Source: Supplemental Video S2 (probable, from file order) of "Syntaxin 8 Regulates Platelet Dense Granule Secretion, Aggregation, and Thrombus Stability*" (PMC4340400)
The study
The authors compare wild-type mice with mice lacking the SNARE protein syntaxin 8 (Stx8−/−) and test what this protein does in platelet granule secretion, aggregation and thrombus formation.

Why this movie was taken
It belongs to the in vivo thrombus experiments. In an anaesthetised mouse, the exposed right carotid artery was injured by placing filter paper (2 × 1 mm) soaked in 15% ferric chloride on its outer surface for 3 min. Platelets were labelled by intravenous Dylight 488-conjugated anti-GPIbβ antibody, so bright signal (greyscale) reports labelled platelets at the injury site. There is a single panel. The injury site was filmed by time-lapse for 20 min in each experiment; the part and frame interval shown here are not stated (180 frames), and no clock or scale bar is printed. Two such videos accompany the paper; the file does not say whether this mouse is wild-type or Stx8−/−.

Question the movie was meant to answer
How does the mass of labelled platelets at the injury site behave over time under blood flow, and does it stay in place or do pieces come away?

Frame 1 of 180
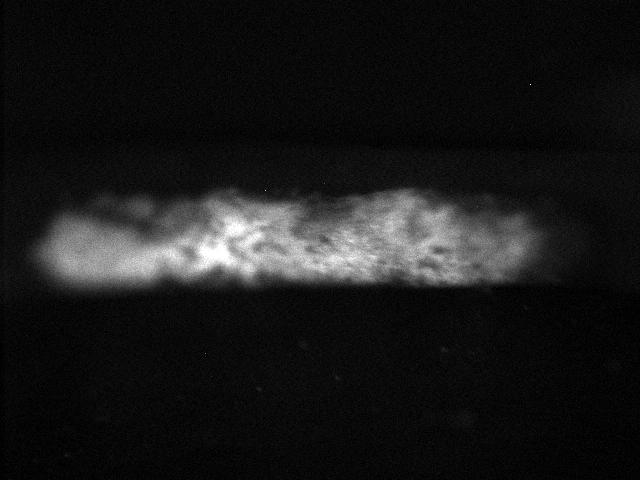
Platelets have already built a large deposit along the injured carotid artery, so this frame catches a thrombus well under way rather than its start. In this model, ferric chloride is known to damage the endothelium and vessel wall. Platelets are then caught from fast arterial flow, largely through GPIb binding to von Willebrand factor, and are activated by exposed matrix and thrombin. They release granule contents, including ADP from dense granules, which recruit more platelets and help activate integrin αIIbβ3; fibrinogen and fibrin then bind the aggregate together. SNARE proteins drive that granule release, so the experiment asks whether losing syntaxin 8 changes how the mass grows and resists shear. This mouse's genotype is not given.

Anti-GPIbβ signal forms an elongated mass with a fairly straight border along one side, probably following the artery wall. Its texture is uneven: very bright clumps suggest thicker or denser packing, while small dark gaps hold fewer labelled platelets. One end is a smooth, rounded lobe, perhaps a bulkier part of the thrombus lying out of focus, or platelets pooled in slow blood. The artery beyond is dim, as expected if free platelets are sparse or pass too fast to resolve. Flow and stability cannot be judged from one frame.

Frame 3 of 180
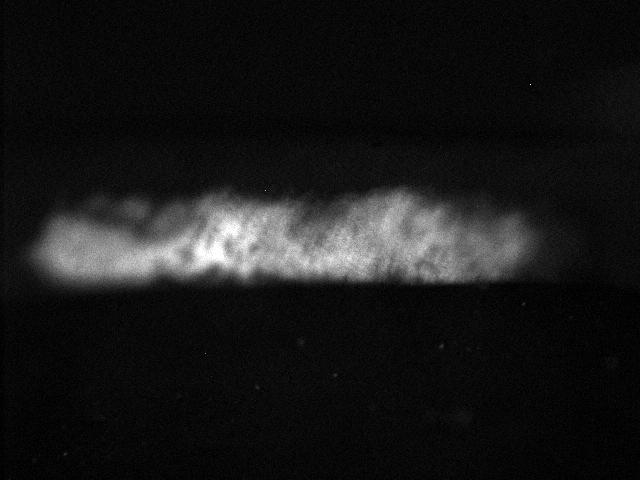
The thrombus holds its place and overall shape over this short interval, with no piece visibly leaving and no clear growth. Its lobe, bright clumps and notched border all persist, so most of these platelets are anchored to the wall or to one another firmly enough to withstand the flow at this moment. The lobe's steady outline makes a bulky, attached part of the thrombus somewhat more likely than freely moving platelets, though a slow, trapped pool could also look constant.

The small platelet-poor gaps keep their pattern at first, then blur in the current frame. The mass and the specks in the surrounding tissue shift slightly together, so the artery was probably moving with pulse or breathing, with some change of focus. The lost detail therefore should not be read as gaps filling with platelets or the aggregate compacting.

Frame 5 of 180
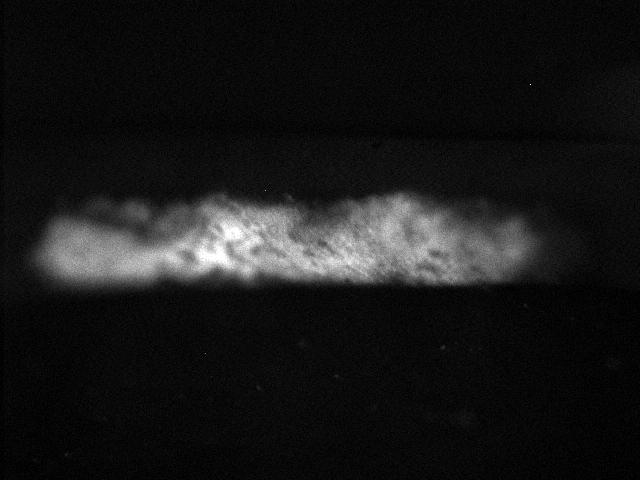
The thrombus remains anchored, with no fragment visibly leaving and no measurable growth. Its lobe, brightest platelet clumps and deep notch on the lumen-facing or far side all keep their places, so the bonds holding platelets to the wall and to each other are bearing whatever flow is present.

The small platelet-poor gaps are distinct again through the middle of the mass, which supports the earlier view that their blurring was a focus change as the artery moved, not platelets filling them. Their return suggests a lasting uneven structure: packed aggregates separated by looser pockets, or perhaps unlabelled wall tissue or trapped red cells blocking the platelet signal. The fine slanting grain also changes direction as focus shifts, so it is not good evidence that platelets or fibrin have lined up with flow. An interval this short cannot show whether granule release is still recruiting platelets.

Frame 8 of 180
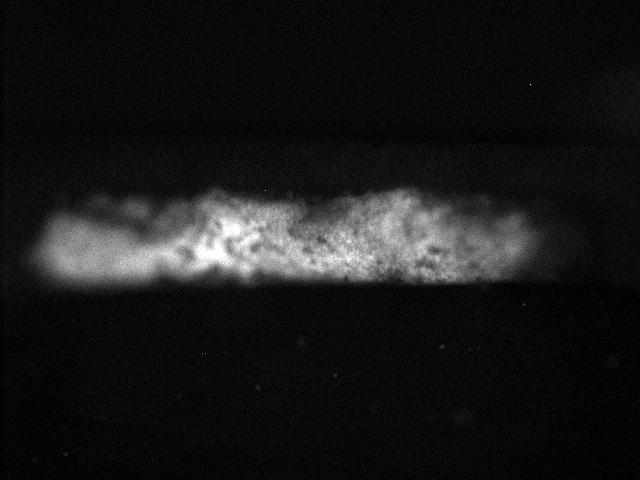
The thrombus stays anchored and neither grows nor sheds a resolvable piece. The lobe, the brightest clumps, the deep notch and the larger platelet-poor gaps all keep their places relative to one another, so the platelets are behaving as one attached mass rather than sliding or rearranging under flow.

The slanting grain gives way to a finer, granular texture in the middle of the mass. Because the larger gaps do not move with it, this fits slight motion or refocusing of the artery better than platelets reorganising, and the grains cannot safely be read as single platelets. A faint tuft beside the notch also fades. It could be a few loosely held platelets washing off, but no departing fragment is seen, and the focus change could hide it equally well.

A steady outline does not mean activity has stopped: platelets may still be joining and leaving in balance, or secreting inside the mass, without changing this label.

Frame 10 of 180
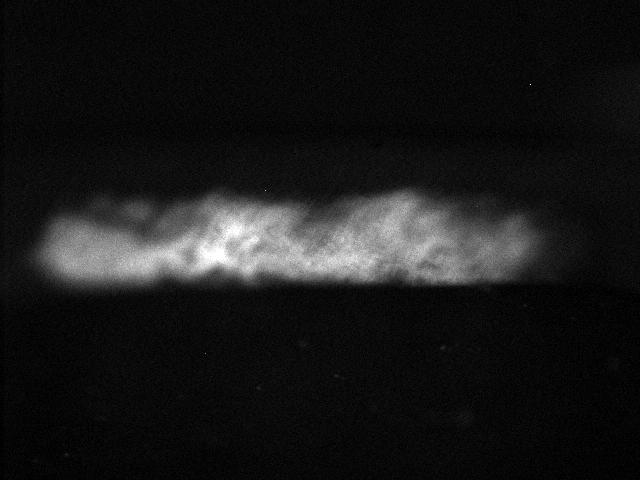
The thrombus is still one attached mass, with no visible growth and no piece coming away. The lobe, the brightest platelet clumps and the notch keep their places and outlines, so platelet bonds to the wall and to each other are holding through another movement of the artery.

The platelet-poor gaps in the middle stay crisp at first, then smear in the current frame. The specks in the surrounding tissue dim and smear at the same moment, so this is the vessel moving or leaving focus, not platelets filling the gaps or the aggregate compacting.

The lobe stays smooth even when the middle of the mass is sharp. That fits a part of the thrombus lying at another depth, though an evenly packed region or a slow platelet pool would look similar. Whether secretion is still recruiting platelets remains unresolved.

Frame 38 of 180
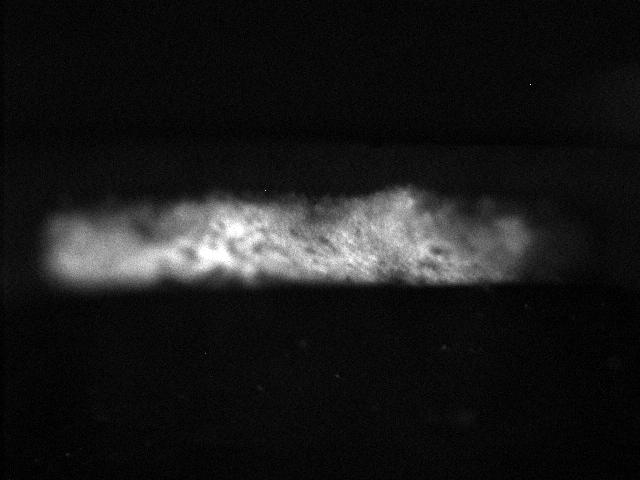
The thrombus begins to remodel while its base stays anchored: platelets at the exposed surface are being moved toward the smooth lobe. Between frames 26 and 27, the lobe-facing shoulder of the brightest clump abruptly reaches into the dim recess beside the lobe, by roughly a third of the deposit's thickness. It stays there whether the artery is sharp or smeared. So sudden a shift suggests that platelets already in the mass slid under flow, rather than being newly caught, and its direction hints that blood runs toward the lobe.

The deep notch is also shallower, with faint, tufted signal across its mouth. Lower shear in such a recess could favour new attachment, helped by local ADP and thrombin. However, surface platelets beside the notch creep slightly toward the lobe too, so some of the filling is probably displacement. Secretion itself is not visible here.

The faint wisps above the lobe have gone by now and may have washed away, although none is seen leaving. The wall-side gaps keep their places and overall length barely changes, so the attached base holds while the surface shifts.

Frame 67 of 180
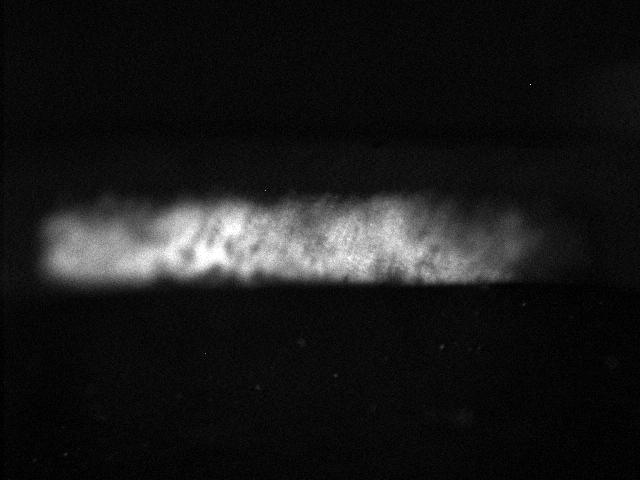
The thrombus loses the top of its tallest peak, in a sequence that shows which way it is pulled. At frame 50 the peak beside the former notch is still pointed. At frames 51 and 52 its top is a rounded bulge displaced toward the lobe, and at 53 the bulge is gone. The lower, nearly level margin persists through later sharp and smeared views, so this is a change of state rather than the current blur. Flow probably sheared off a loosely bound platelet cluster; it is not followed after it leaves the peak. At the end away from the lobe, a bright patch jumps the same way at frame 55 and then fades.

These matching directions make the lobe the likely downstream end, and they make contraction or a tilt of the vessel poorer explanations. The shoulder of the brightest clump also keeps advancing into the recess beside the lobe. Faint, tufted signal now spans the notch's mouth, probably part capture and part creep from the peak's flank.

Known work describes a densely packed core with fibrin under a looser, weakly activated shell supported by ADP and thromboxane (PMC8745592). A fixed base beneath a moving surface fits that, but this label reports platelets, not their activation or secretion.

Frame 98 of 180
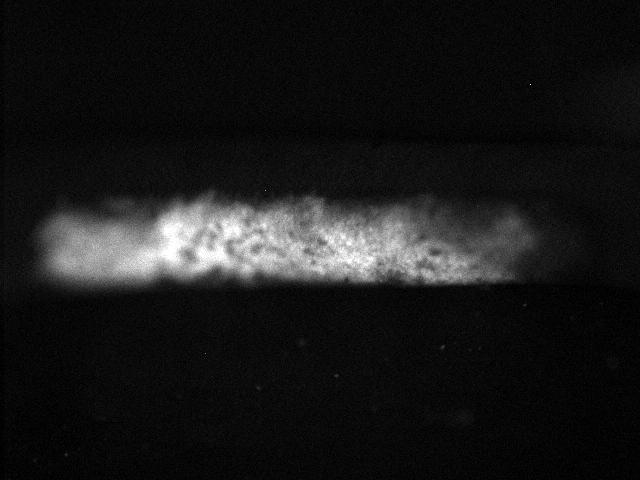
The thrombus keeps shifting its outer platelets toward the lobe, gaining in some places and losing in others, while its base stays anchored. The upper part of the brightest clump has pushed further into the recess beside the lobe, which is now largely closed, and this leading part has become the brightest region near the lobe. So slow an advance fits a cohesive block of platelets being dragged along by flow; packing or local capture could add to its brightness.

On the exposed margin, two tufts stand out, one over the brightest clumps and one nearer the middle, probably from capture or from platelets drawn outward by flow. Toward the end away from the lobe, the once-bright shoulder is lower and dimmer. A small bright crest there is present at frame 90 and absent at 91, and it does not return in later sharp and smeared views. Shear stripping is the likeliest cause, although this cluster is not seen travelling and could have folded or left focus.

The larger platelet-poor gaps near the wall do not move. ADP from dense granules is known to help stabilise outer platelets, but this turnover alone does not reveal secretion or genotype.

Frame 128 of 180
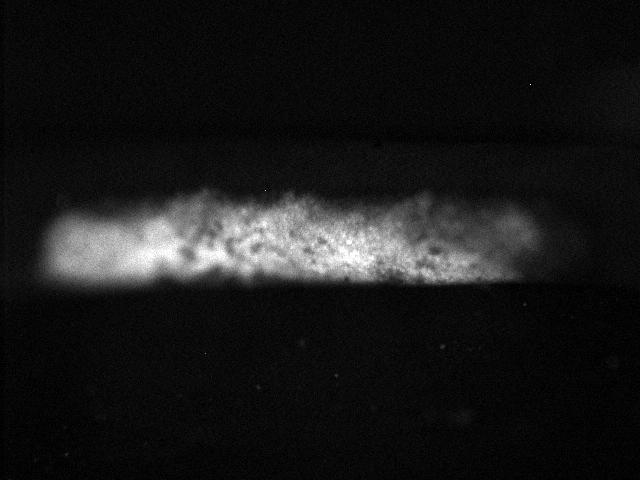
The thrombus sheds a visible piece. The bright block that had advanced beside the lobe pulls away from the clump behind it from about frame 112, leaving a dim, smooth patch where its signal falls by about a third. At frame 117 a rounded platelet cluster, about a third of the deposit's thickness across, sits detached over the lobe; at 118 it is gone. It lies just beyond the part that was lost, so this is best read as an embolus carried toward the lobe, the likely downstream end. The dim patch persists through later movements of the artery.

The rest of the block remains against the lobe and merges with its shoulder, so the lobe's brightening is probably due to displaced platelets more than fresh capture. At frames 124 and 125 a faint plume trails from the lobe's free end, which is then slightly shorter and dimmer: probably a second, smaller loss.

The gaps below the dim patch survive and a tuft still caps the margin, so the break ran through the outer mass rather than along the wall. This bright region, which had looked like firm core, was less secure than its brightness suggested. Overall length and height change little.

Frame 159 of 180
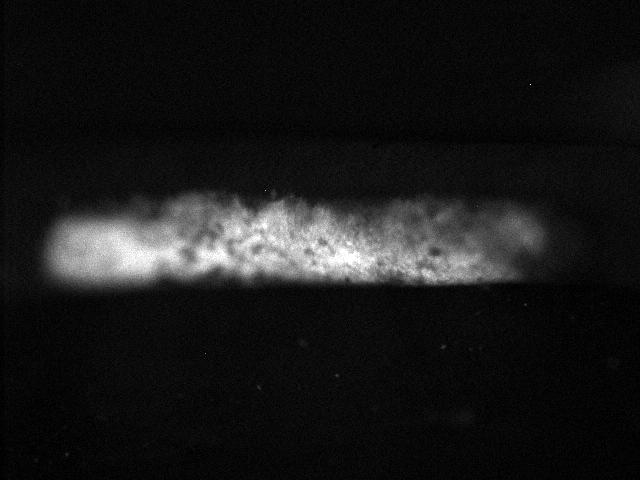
The thrombus keeps creeping and turning over along its exposed edge, and a new cleft opens while the deeper mass stays attached. Between the tuft nearest the lobe and the middle tuft, a nearly continuous margin now dips inward, leaving the middle tuft as a steeper peak. Small tufts are lost from this stretch, one between frames 132 and 133, while the middle tuft itself moves slowly toward the lobe. The cleft persists as the artery moves in and out of focus and the gaps beneath it do not shift, so flow is probably stripping and dragging weakly bonded outer platelets over a fixed base.

The bright remnant at the lobe's upper shoulder fades, most clearly around frame 144, but the body of the lobe grows brighter. Platelets may have settled into the lobe, or been lost from the shoulder while others arrived. Faint wisps are back above the lobe, and the tuft toward the opposite end is broader, suggesting fresh capture or rearrangement.

A faint wisp lingers just outside the middle peak for several frames; it may be a tethered strand of platelets or an out-of-focus deposit, and it is not seen to break free. Turnover is partial, without wholesale embolisation.

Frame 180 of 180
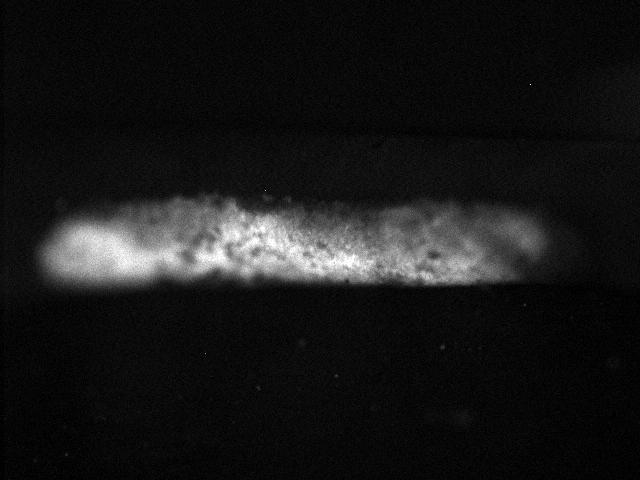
The thrombus loses its middle tuft by sliding, the best-resolved detachment of this interval. Until frame 172 the tuft ends in a steep block on the side away from the lobe. At 173 and 174 that block appears shifted bodily toward the lobe and piled into a crest, exposing a dim, granular layer where it had been. At 175 the crest is much reduced, and by 179 the remaining peak has gone too, leaving a sharp step from the tuft nearest the lobe down to a lower margin. The slide covers about half the deposit's thickness within a few frames and runs toward the likely downstream end, so shear probably peeled a cohesive cluster from a better-bonded base. Its final departure is not caught, so some platelets may have resettled.

The platelet-poor gaps beneath keep their pattern, which places the break within outer platelet contacts. Faint wisps remain outside the margin after the peak has gone, so they were probably not held by that peak; they may lie on the wall or out of focus. The lobe's upper shoulder dims further while its body stays bright and weak signal spreads above it, suggesting redistribution or fresh capture. Most of the mass still holds: partial, episodic shedding, whose link to secretion or genotype this movie alone cannot show.

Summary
Ferric chloride damages the carotid wall, and platelets from the blood adhere, activate and bind one another. In known work, secreted ADP helps keep integrin αIIbβ3 active, while fibrin reinforces the aggregate. Labelled platelets had already formed a long thrombus by frame 1, and it barely changed through frame 10. From about frame 27, outer platelets crept or jumped toward the smooth lobe, probably downstream, while wall-side platelets and deeper gaps did not move. The tallest peak was pulled toward the lobe and lost its top at frames 50–53; a crest vanished at 91. The upper part of the brightest clump slid against the lobe, and a detached cluster was caught over it at frame 117. A cleft opened by 159, and the middle tuft slid away over frames 172–179. The lobe brightened by about a quarter, while total signal and length hardly changed. The system therefore behaved as a fixed base under a weaker outer layer dragged by flow. Real times cannot be given because the frame interval is unknown.

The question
The movie largely answers the question. Most of the platelet mass stays in place from frame 1 to 180, with no wholesale embolisation or obvious net growth, but pieces do come away repeatedly. The best evidence is the detached cluster at frame 117, backed by the displaced bulge at 51–52 and the sliding block at 173–174. All move toward the lobe, which makes contraction or tilt poor explanations. None is followed downstream, so how much is lost and how much resettles is uncertain. In the paper's other movie, whose genotype the file also does not state, creep in the same direction is mostly limited to the outermost edge and labelled signal rises by about 15%; here movement reaches deeper and signal stays level. Two mice without stated genotypes cannot reveal what syntaxin 8 does.

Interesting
Outer platelets slide as cohesive blocks over gaps that stay fixed, suggesting a weak plane within the thrombus. I am confident of the sliding, less of its speed, because the frame interval is unknown. In another mouse model, blocking P2Y12 dissolved much of a formed thrombus but left small wall-attached aggregates (PMC8619398). Fast volumetric imaging with downstream emboli detection, plus P2Y12 blockade, would test whether ADP sets this plane.

Under the lost peak, platelets nearest the wall brighten by about a fifth and stay bright, while the layer above fades progressively. They could be contracting, or simply be less hidden or in better focus as the cover thins. Confidence is low; volumetric imaging with P-selectin and fibrin labels, with and without myosin inhibition, would help.

Several platelet-poor gaps persist throughout. They could be trapped red cells, unlabelled wall tissue or plasma channels that carry agonists. Their persistence is fairly certain, their identity is not; red-cell labelling, fluorescent dextran and later histology could distinguish these.

